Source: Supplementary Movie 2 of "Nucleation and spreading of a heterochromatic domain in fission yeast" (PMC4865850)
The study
The authors put the H3K9 methyltransferase gene clr4+ back, by a genetic cross, into Schizosaccharomyces pombe whose mating-type region had lacked heterochromatin (clr4Δ parent). They follow reporter genes in single cells to measure the kinetics of heterochromatin formation.

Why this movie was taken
It follows live clr4+ progeny grown from germinated spores in a growth chamber in minimal medium, from about the first division after clr4+ re-introduction. They carry nuclear-targeted YFP at the (EcoRV) site in the mating-type region; YFP is expressed without heterochromatin and repressed by established heterochromatin. This file is the green channel alone (YFP; the movie caption says GFP), a single panel shown in grey. A euchromatic control, ura4::mCherry, is in a companion movie. Widefield epifluorescence, ×100 objective. Frame interval, total duration and scale are not given; no clock or scale bar is visible in the frames supplied. Many frames are repeats (about 49 distinct of 145).

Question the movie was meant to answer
How does the nuclear YFP signal behave over time in individual cells and their descendants after clr4+ is re-introduced?

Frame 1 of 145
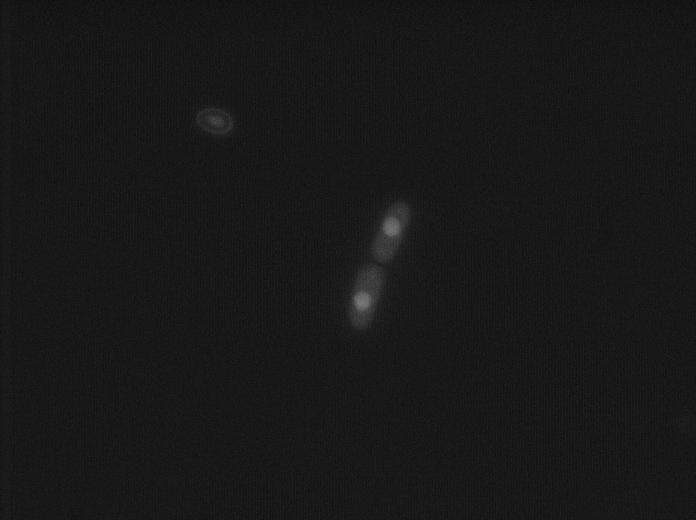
In these fission yeast cells, the mating-type reporter still has the output of an unsilenced locus: both sisters of a recently divided pair have a YFP-filled round nucleus. The nuclei are similarly bright and lie away from the new division site, as expected after mitosis has separated them. The weaker cytoplasmic signal is probably YFP not yet imported or leaking from the nucleus, plus autofluorescence and out-of-focus light.

From other work, Clr4 methylates histone H3 at lysine 9. Silencing starts at nucleation sites, notably the RNAi-dependent cenH element, and spreads because Clr4 also binds the mark it makes, while HP1 proteins such as Swi6 help compact and silence the region. The cross has returned clr4+ to a mating-type region that had none of this mark, so the cells must build heterochromatin anew and then pass it on through replication.

YFP reports that process indirectly and late. A bright nucleus now does not exclude early methylation, because stable protein made earlier persists after transcription stops and falls mainly by dilution as cells grow and divide. The test is whether descendants dim, and whether sisters do so together.

The small, dim oval body with a bright rim nearby is probably an ungerminated spore with an autofluorescent wall.

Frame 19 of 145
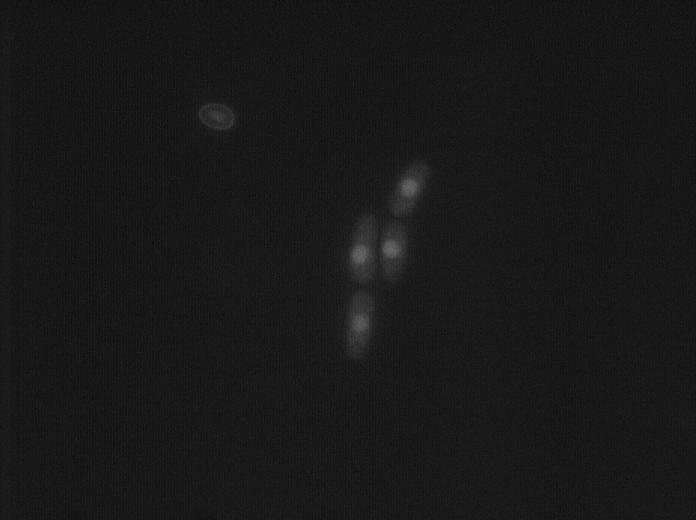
Both cells have completed a cell cycle without switching the reporter off: all four granddaughters still hold YFP in their nuclei. The two cells lengthened, mostly with one nucleus each, and then entered mitosis almost together, as recently born sisters of similar size often do. By frame 10 each held two separated nuclei. The upper cell's nuclei lay near its tips, as in late anaphase, while the lower cell's were closer together beside a forming division site, so it was probably slightly ahead. By frame 13 both had divided, and the inner daughters slid alongside each other as they grew.

Nuclear YFP is modestly weaker than at the start, most noticeably in the lowest cell, but that difference is within what focus could produce. The decline is shared by all four, so dilution, bleaching or reduced expression could explain it; it is not yet evidence of silencing. One division has therefore not produced a clear YFP-off state, though methylation could already be accumulating.

The oval body has not grown, supporting an ungerminated spore.

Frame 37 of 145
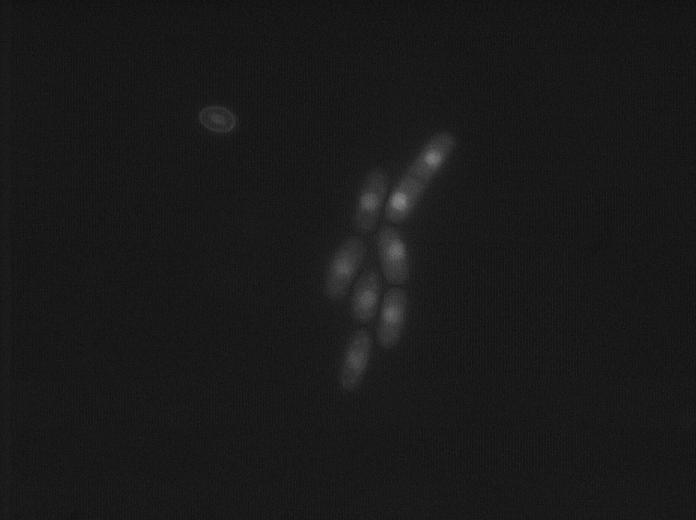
The microcolony has gone through another round of nuclear division with YFP still in all eight nuclei, so no lineage has clearly reached the off state. The two lower-left sisters divided first and nearly together. Their right-hand cousins followed: the inner one has separated, and the uppermost has well-spaced nuclei and a probable septum. That order fits the small lead inferred for the lower founder's branch.

YFP stayed concentrated in the uppermost cell's nucleus as it split, as expected from fission yeast's closed mitosis, in which the nuclear envelope persists.

The branches now differ in output from the mating-type reporter. The uppermost pair has about twice the nuclear YFP contrast of the four lower-left descendants, and the bottom cell is weakest. In the companion recording, euchromatic mCherry is not correspondingly weaker in the lower-left nuclei, so focus and nuclear size explain little of the gap; at frame 19 the two reporters were in similar proportion in all four cells. Early partial repression in the lower-left branch, with old YFP being diluted, is possible, but so is stronger YFP expression in the uppermost pair. Continued dimming through the next cycle would favour silencing.

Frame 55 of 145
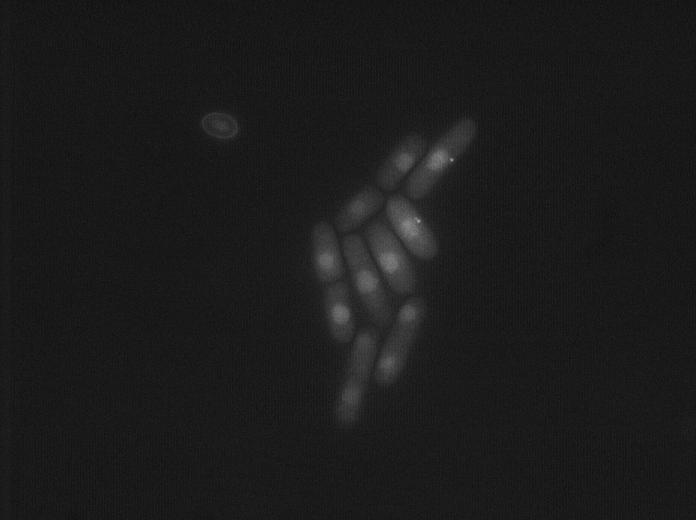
The colony is entering its third observed round of division with YFP still in the nuclei, so no lineage has convincingly switched the reporter off. Two cells on the left flank lengthened, separated their nuclei by frame 52 and had divided by frame 55. A lower cell now holds two nuclei near its tips, as in late anaphase. The bottom cell has gone through nuclear division too: its single faint nucleus stretched until it lost its outline at frame 52, and two faint nuclei now lie toward its opposite ends, as the euchromatic mCherry in the companion recording confirms. The uppermost and inner cells remain mononucleate. Small differences in birth time and growth are probably loosening the early synchrony.

The lower-left branch gives a mixed answer to the dimming test. Its left-flank daughters have clear, compact YFP nuclei, which argues against lasting repression there. The bottom cell is the exception: its YFP, relative to its own mCherry, has fallen by nearly half since frame 37 while the mCherry brightened. Reduced YFP synthesis would explain this, but some YFP remains.

The uppermost pair keeps the most YFP relative to mCherry, so its prominence is not just a matter of focus or cell-cycle stage. The new pinpoints in these cells also appear in the mCherry channel, so they are probably autofluorescent granules rather than heterochromatin foci.

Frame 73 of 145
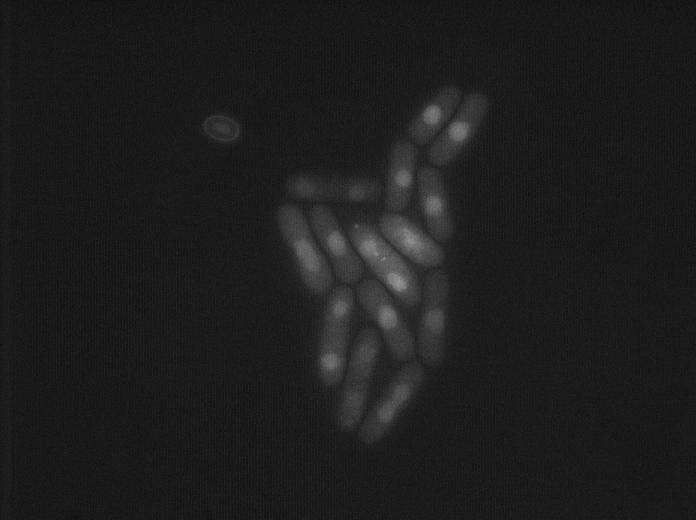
The reporter remains on in most of the colony, now fourteen cells, but two candidates for partial repression stand out: the cell capping the left side and the slender bottom cell. The capping cell lengthened and has now separated two faint nuclei, so growth with reduced synthesis could be diluting old YFP. Its euchromatic mCherry in the companion recording is as strong as its neighbours', so focus and general loss of expression do not explain its weak YFP. The bottom cell is harder to interpret: it has kept the two faint nuclei it made by frame 55 without dividing between them, so its cell cycle has stalled after mitosis.

Cell cycles are diverging. The capping cell's sister divided into two cells with stronger YFP than it had itself, so sisters born together are taking different courses. With the uppermost cell's two daughters they make four upper cells carrying compact, YFP-rich nuclei. The left-flank sisters, born around the previous frame, are already back in nuclear division: one is binucleate, the other has an elongated nucleus. Of the two bright inner cells, the granular one separated its nuclei by frame 70 but has not divided, and its neighbour still has one nucleus.

Pinpoints came and went in different cells, which fits cytoplasmic, probably autofluorescent, granules rather than a chromosomal locus.

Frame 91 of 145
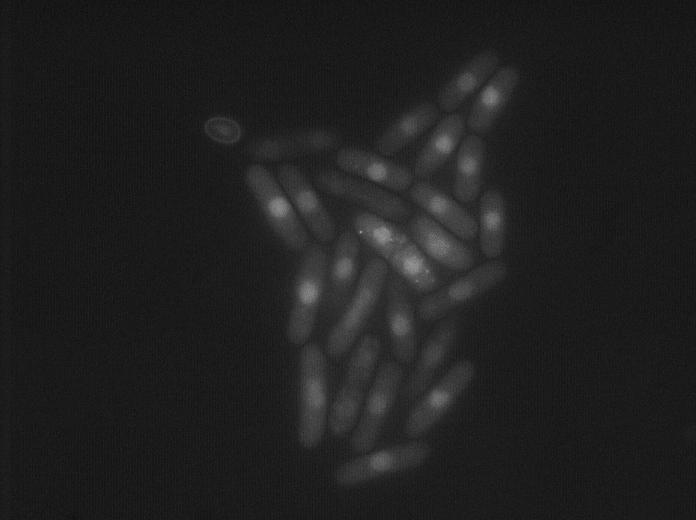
The first convincing repressed lineage is emerging in the two daughters of the capping cell. They separated with weak YFP nuclei and dimmed together as they lengthened; the inner daughter now lacks a distinct YFP nucleus, and the outer one holds two very faint ones. In the companion recording both have just divided their nuclei, with euchromatic mCherry still strong, so the reporter loss is specific to the mating-type region and neither focus nor failing expression explains it. Loss of contrast over most of a cell cycle, with both cells still growing, fits a stop in YFP synthesis followed by dilution. Shared dimming suggests their mother had already established heterochromatin, probably passed on through replication, though YFP does not show the methylation itself.

Elsewhere the reporter stays on: the four upper cells became eight, all with YFP nuclei, so silencing is asynchronous across lineages. Two upper sisters, born from a daughter of the capping cell's sister, are weaker than the rest, and so is a small cell near the lower right; all keep strong mCherry.

The slender bottom cell has now held two nuclei without dividing since frame 55. Its mCherry is fading as well as its YFP, so its weakness probably reflects an ailing cell, not specific silencing. The granular inner cell, binucleate since before this interval, visibly built its septum only around frame 88; its high YFP and lagging cycle may reflect a physiological difference.

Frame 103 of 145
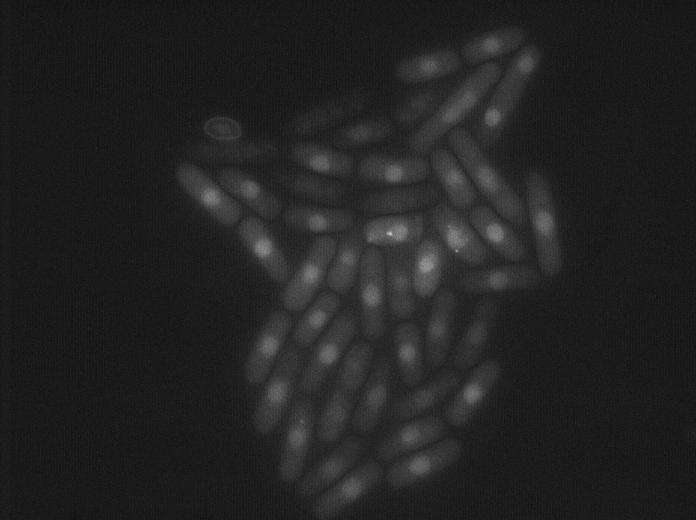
The repressed state has now passed through a full division. Both daughters of the capping cell divided early in this interval, and as their products grew, the faint nuclear YFP that was left sank almost to cytoplasmic level. All four granddaughters are dark, while a neighbouring cell wedged between the two pairs divided into daughters with distinct YFP nuclei. This makes focus an unlikely cause, and because the dark cells still lengthen and divide, ill health is unlikely too. The likeliest reading is that heterochromatin is being inherited: parental nucleosomes carrying H3K9 methylation go to both sister chromatids, and Clr4 re-methylates the newly added histones.

Most other lineages stay on as the colony grows from the mid-twenties to more than forty cells, so switching is still lineage-specific. Two more groups are possible early switchers: a weak pair just born in the upper branch, and several dim cells at the lower right. Both retain some signal.

The granular inner cell finally separated, and both of its short daughters kept high YFP.

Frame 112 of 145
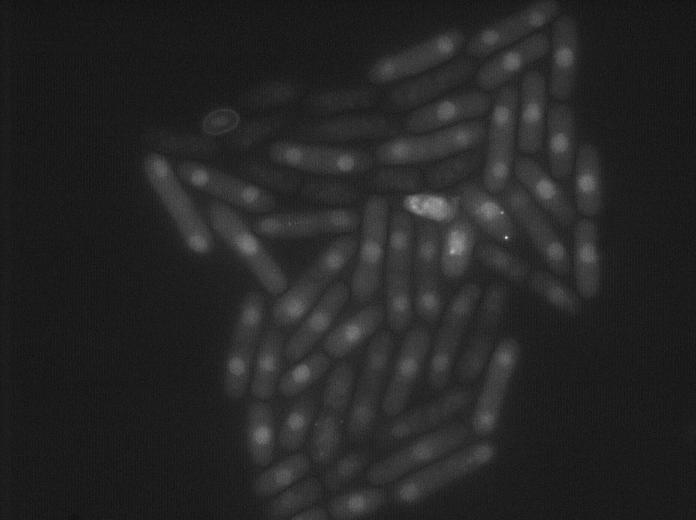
The repressed state has now survived another division: all four dark cells of the capping-cell lineage divided, and their eight daughters have no distinct YFP nucleus. Neighbours wedged among them keep crisp nuclei through mitosis, and the dark cells keep strong euchromatic mCherry in the companion recording, so this is a heritable off state rather than poor focus, consistent with heterochromatin being copied at each replication. Their continued growth also argues against silencing here being a by-product of sickness.

A second lineage has followed. The weak pair in the upper branch lengthened while its residual nuclear YFP sank into the cytoplasmic level in both cells, as expected if synthesis stopped before or around their birth. The pair descends from the capping cell's sister, most of whose other descendants remain on.

At the lower right, two sisters born weak before frame 103 faded in parallel and both have just divided their nuclei; one has lost a distinct YFP nucleus beside a cell with two bright nuclei, and the other has only traces left. Several dim neighbours still show theirs.

One granular inner cell has shrunk and lost its nuclear outline as signal filled the whole cell in both reporters' channels. It is probably dying, with autofluorescence contributing, so its brightness, earlier read as high YFP, cannot be taken as reporter activity.

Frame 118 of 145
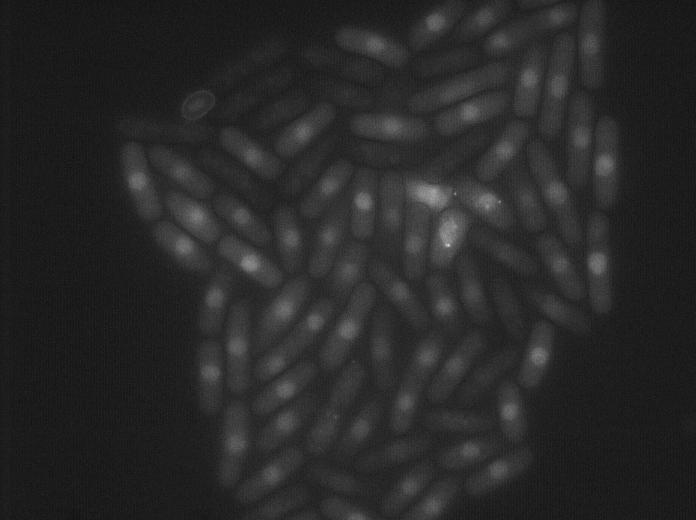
The off state is being copied through further divisions. In the capping-cell lineage, the dark cells keep growing with no distinct YFP nucleus, and the euchromatic mCherry of the companion recording shows several of them in or through nuclear division. Both of the silenced upper-branch pair have split, giving dark daughters. At the lower right the two faded sisters have each divided, and all four of their daughters have little or no nuclear YFP although their mCherry nuclei are bright, making this a third off lineage; the bright binucleate cell beside them gave two YFP-positive daughters. Fading of a whole group of cousins suggests that YFP synthesis had already dropped in their common grandmother, the weak cell of frame 91, consistent with inherited H3K9 methylation.

On cells wedged among the capping-cell descendants and on the left flank also finished dividing and passed on YFP to both daughters, so the active state is inherited too. A few new inner sisters differ in nuclear brightness; this is too soon after birth for dilution of stable protein, so focus is likelier than asymmetric silencing.

The probably dying cell is smaller still, and its neighbouring sister is now mottled throughout, so it may be failing too.

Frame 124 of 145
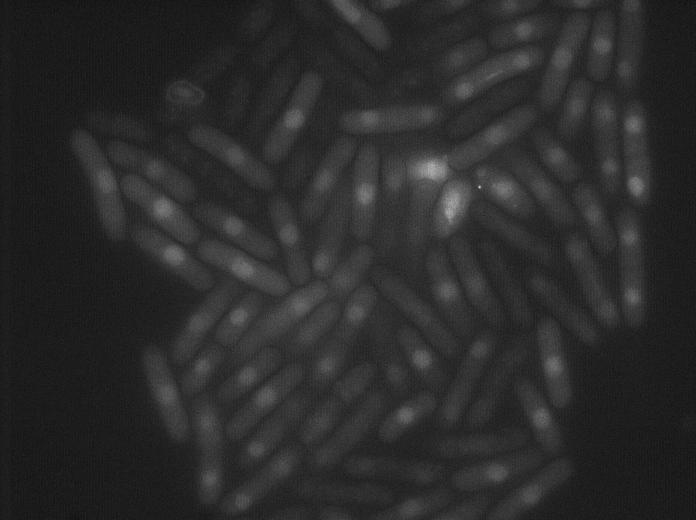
YFP-positive lineages pass through mitosis with the reporter still on, while the three off lineages show no return of nuclear YFP. Along the colony's right flank, three neighbouring cells elongated and went from one nucleus to two well-separated YFP nuclei, and an inner neighbour, already binucleate at frame 121, has split into two positive daughters. In an upper cell, a thin strand now joins the separating nuclei: probably the nuclear-envelope bridge around the anaphase spindle, still holding reporter protein, as expected of closed mitosis. The dark cell beside it stays dark, so the two states coexist within a shared environment.

The weaker half of the third lineage, two cells lying across the lower right, has lengthened and lost most of its remaining nuclear YFP contrast. Their euchromatic mCherry nuclei stay bright and sharp in the companion recording, so focus is excluded and the loss fits dilution after synthesis stopped. One of them, and their dark cousins, have already separated their nuclei without any YFP nucleus reappearing, so the silenced cells keep cycling. By now about a fifth of nuclei that are sharp in mCherry have no YFP contrast.

The shrunken bright cell and its rounded sister neither elongated nor divided, supporting physiological failure.

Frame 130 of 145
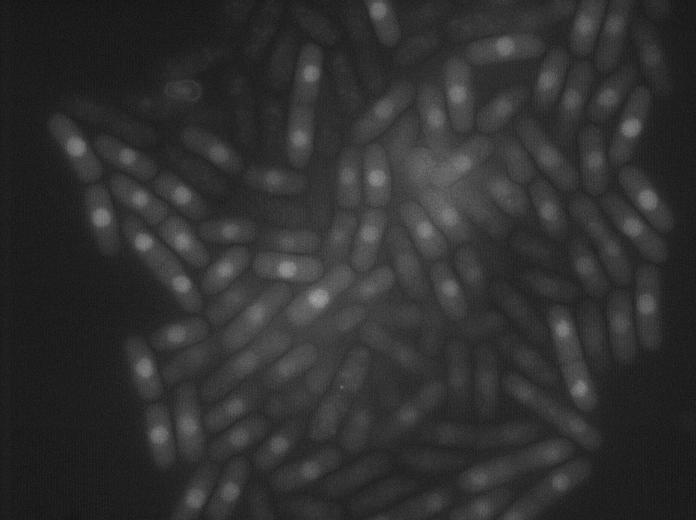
The on and off states are both being carried through another round of division. Along the left flank, several YFP-positive cells separated their nuclei by frame 127 and divided into daughters with similarly bright nuclei. In the upper colony another became binucleate beside capping-cell descendants that remain dark. Near the centre, two neighbours divided together: one gave two bright daughters, the other two weaker ones. The weaker pair has euchromatic mCherry at least as strong as the brighter pair's in the companion recording, so focus does not explain the difference. Sisters matching each other more than their neighbours suggests that the level of mating-type reporter expression is inherited, although shared maternal protein contributes.

At the lower right, a dark cell and a weak neighbour each divided by frame 127 into short daughters that resemble their mother, the dark pair without distinct YFP nuclei. All four kept sharp mCherry nuclei, while an adjacent positive cell became binucleate with two bright YFP nuclei. This supports stable silencing there.

The two failing cells no longer have sharp outlines; a diffuse glow remains where neighbours have crowded in. They were probably squeezed out of the focal plane, though lysis is possible, so the lost brightness is not evidence of silencing.

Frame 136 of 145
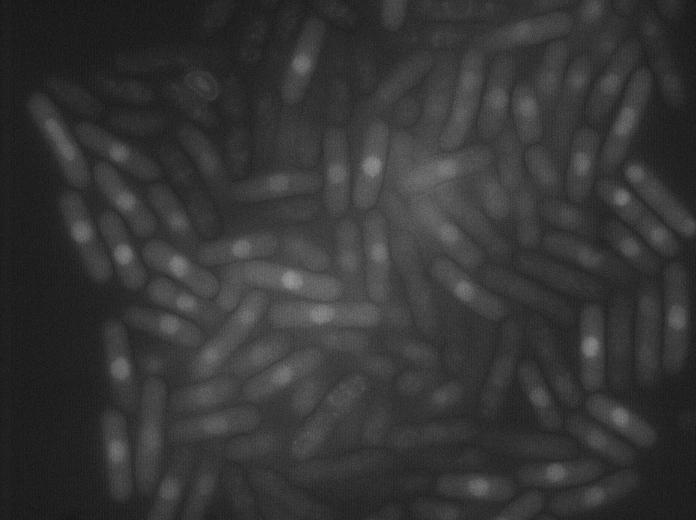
YFP-positive lineages are entering another wave of mitosis while established off cells stay off. Two binucleate cells, on the left flank and at the lower right, divided by frame 133, and all four daughters kept bright nuclei. On the right flank, two neighbours then separated their YFP-filled nuclei almost together. The outermost left-flank cell and an upper-right cell now have stretched nuclei, consistent with early anaphase inside an intact envelope. Another left-flank nucleus lost its round outline between frames 133 and 136; this was too abrupt for dilution of stable YFP, and its mCherry is spread in the same way in the companion recording, so mitosis or focus fits rather than silencing.

Among these dividing cells, dark cells at the lower right lengthened without regaining nuclear YFP, one of them directly beside a bright neighbour. Growth has therefore neither reactivated the reporter nor spread silencing between cells, as expected if each chromosome carries its own state.

Cells without a YFP nucleus are now a substantial part of the colony: roughly a quarter to a third of the nuclei that are sharp in euchromatic mCherry show no YFP contrast, so crowding and haze alone cannot account for them. One daughter of an upper binucleate cell did become a diffuse glow in both reporters, which is loss of focus.

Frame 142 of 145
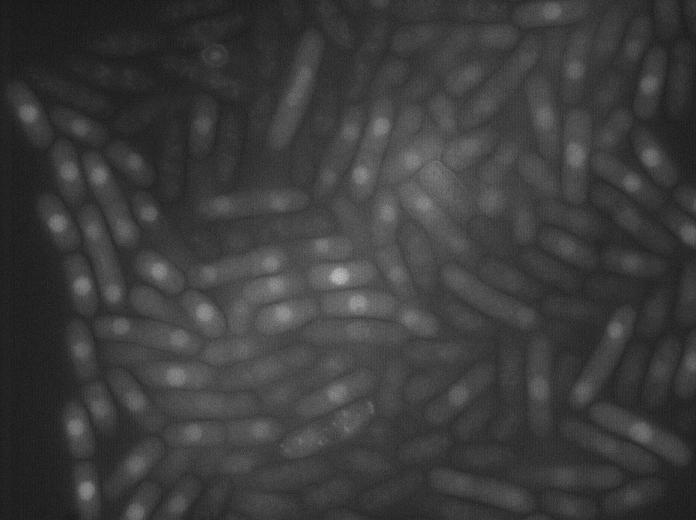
Mitosis runs through much of the YFP-positive population, and most products keep the reporter on. The outermost left-flank cell finished anaphase and split into two positive daughters, as did a neighbouring flank cell and two adjacent cells in the central band, one of which showed a fine bridge between its separating nuclei. The left-flank cell whose nucleus had lost its outline shows two YFP nuclei by frame 139, so it was dividing. On the right flank, a positive cell became binucleate beside cells that stay dark, so the two states remain independent.

Several full-length cells have lost their round YFP nucleus in one step, including the long upper cell and one at the lower edge. In the long upper cell the euchromatic mCherry of the companion recording is stretched along the cell as well, so it is in mitosis rather than silenced, and the others probably are too.

A small cell beside the capping-cell descendants shows a YFP nucleus again. It is a daughter of a wedged cell that was positive throughout and divided its nucleus during this interval, so this is not reactivation of a silenced cell. Its dark neighbours keep bright mCherry nuclei without YFP.

The speckled, undivided lower-central cell is the slender bottom cell that stalled with two nuclei at frame 55. It now has no mCherry nucleus, so its speckles are probably autofluorescent granules in a failing cell.

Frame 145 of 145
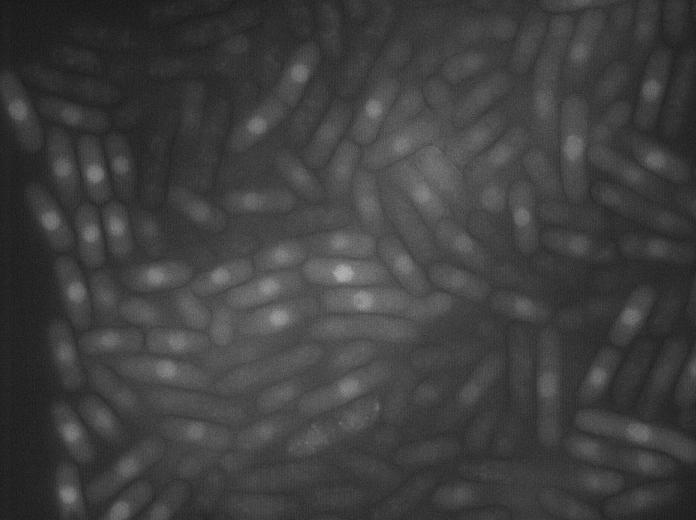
The YFP-positive population finishes a burst of division with the reporter on, so the movie ends with a mosaic of on, weak and off states. The long upper cell and one right of centre, both lacking a round nucleus at frame 142, have each become two cells with compact YFP nuclei. That supports mitotic stretching over silencing. Septation also completed in several binucleate cells on the left flank, in the central band and at the right, mostly yielding matching positive daughters.

Capping-cell descendants stay dark as division proceeds nearby. The small positive cell beside them has lost its crisp nucleus in both reporters, and one flank daughter blurred beside its crisp sister, so both are focus effects and too abrupt for dilution of stable YFP.

Overall, about half of the nuclei that are sharp in euchromatic mCherry still hold clear YFP, about a quarter have none, and the rest are weak. Over the second half of the movie, mCherry contrast stayed level while median YFP contrast roughly halved, so the loss is specific to the mating-type reporter. Heterochromatin probably establishes at different times in different lineages and is then inherited, although YFP lags methylation and focus still limits single-cell scoring in the crowded centre.

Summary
Clr4 methylates H3K9 and binds its own mark, so heterochromatin, once established, can spread and be copied at replication. Nuclear YFP reports the result late, because existing protein must be diluted by growth after synthesis stops.

At frame 1 both founder sisters expressed YFP, and all four descendants at frame 19 and eight nuclei at frame 37 still did, although YFP relative to euchromatic mCherry was by then about twice as high in the uppermost pair as in the lower-left four. Division synchrony loosened by frame 55. The capping cell then separated two faint nuclei at frame 73; its daughters dimmed together by frame 91, and its lineage was four dark cells at frame 103 and eight at 112. A second lineage, descended from the capping cell's sister, faded by frame 112. A third, at the lower right, came from a cell already weak at frame 91 and was four nearly dark cousins by 118. Among nuclei sharp in mCherry, those without YFP contrast rose from none at frame 85 to about a tenth at 103, a fifth at 130 and a quarter at 145. Other lineages carried YFP through repeated closed mitoses, so the colony ended as a mosaic, consistent with heterochromatin being established at different times and then inherited.

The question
The movie answers partly. Nuclear YFP persisted for several divisions after clr4+ returned, then faded gradually in a growing minority of cells; by the end about half of the sharp nuclei still had clear YFP, a quarter had none and the rest were weak. The off state passed to descendants, with no convincing reactivation. The capping-cell lineage shows this best (frames 73, 91, 103, 112), because neighbours wedged among its dark cells kept crisp nuclei; frames 118–145 show continued coexistence. In the companion movie of the same cells, euchromatic mCherry stays bright in the dark cells and level on average from frame 73, so focus, bleaching in general or falling expression do not explain the loss. The movie cannot time methylation or convert kinetics to hours, cells leave the field, and haze still limits scoring of some central cells.

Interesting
1. Related cells silenced together: the capping cell's daughters dimmed in step (frames 73–103), and so did the cousins at the lower right (frames 91–121). Their ancestors may have committed before YFP disappeared. Yet the capping cell's sister kept YFP and most of her descendants stayed on, while one pair among them went dark. Fairly confident for these lineages, but few were traced. Test by comparing sister and cousin switching times across many colonies with a fast-degrading reporter.

2. YFP-positive cells differed in brightness, and sisters often matched: near the centre, one pair was brighter than the adjacent pair (frame 130), although the weaker pair's mCherry was at least as strong. This argues against focus and could mean heritable partial repression, or merely inherited protein. Moderate confidence that the difference is real, low on its cause. Test by following sorted dim and bright cells, normalising YFP to mCherry.

3. Some cells failed. The slender bottom cell divided its nucleus by frame 55 but never divided afterwards, lost its mCherry as well as its YFP and ended speckled, so its dimming should not be scored as silencing. A bright granular cell, binucleate by frame 70, built its septum slowly (frame 88); after separation one daughter shrank (112) and the other became mottled (118). Inherited damage, perhaps aneuploidy from the cross, is possible. Failure is likely, its cause unknown. Test with a viability dye, a chromosome marker and clr4Δ control crosses.

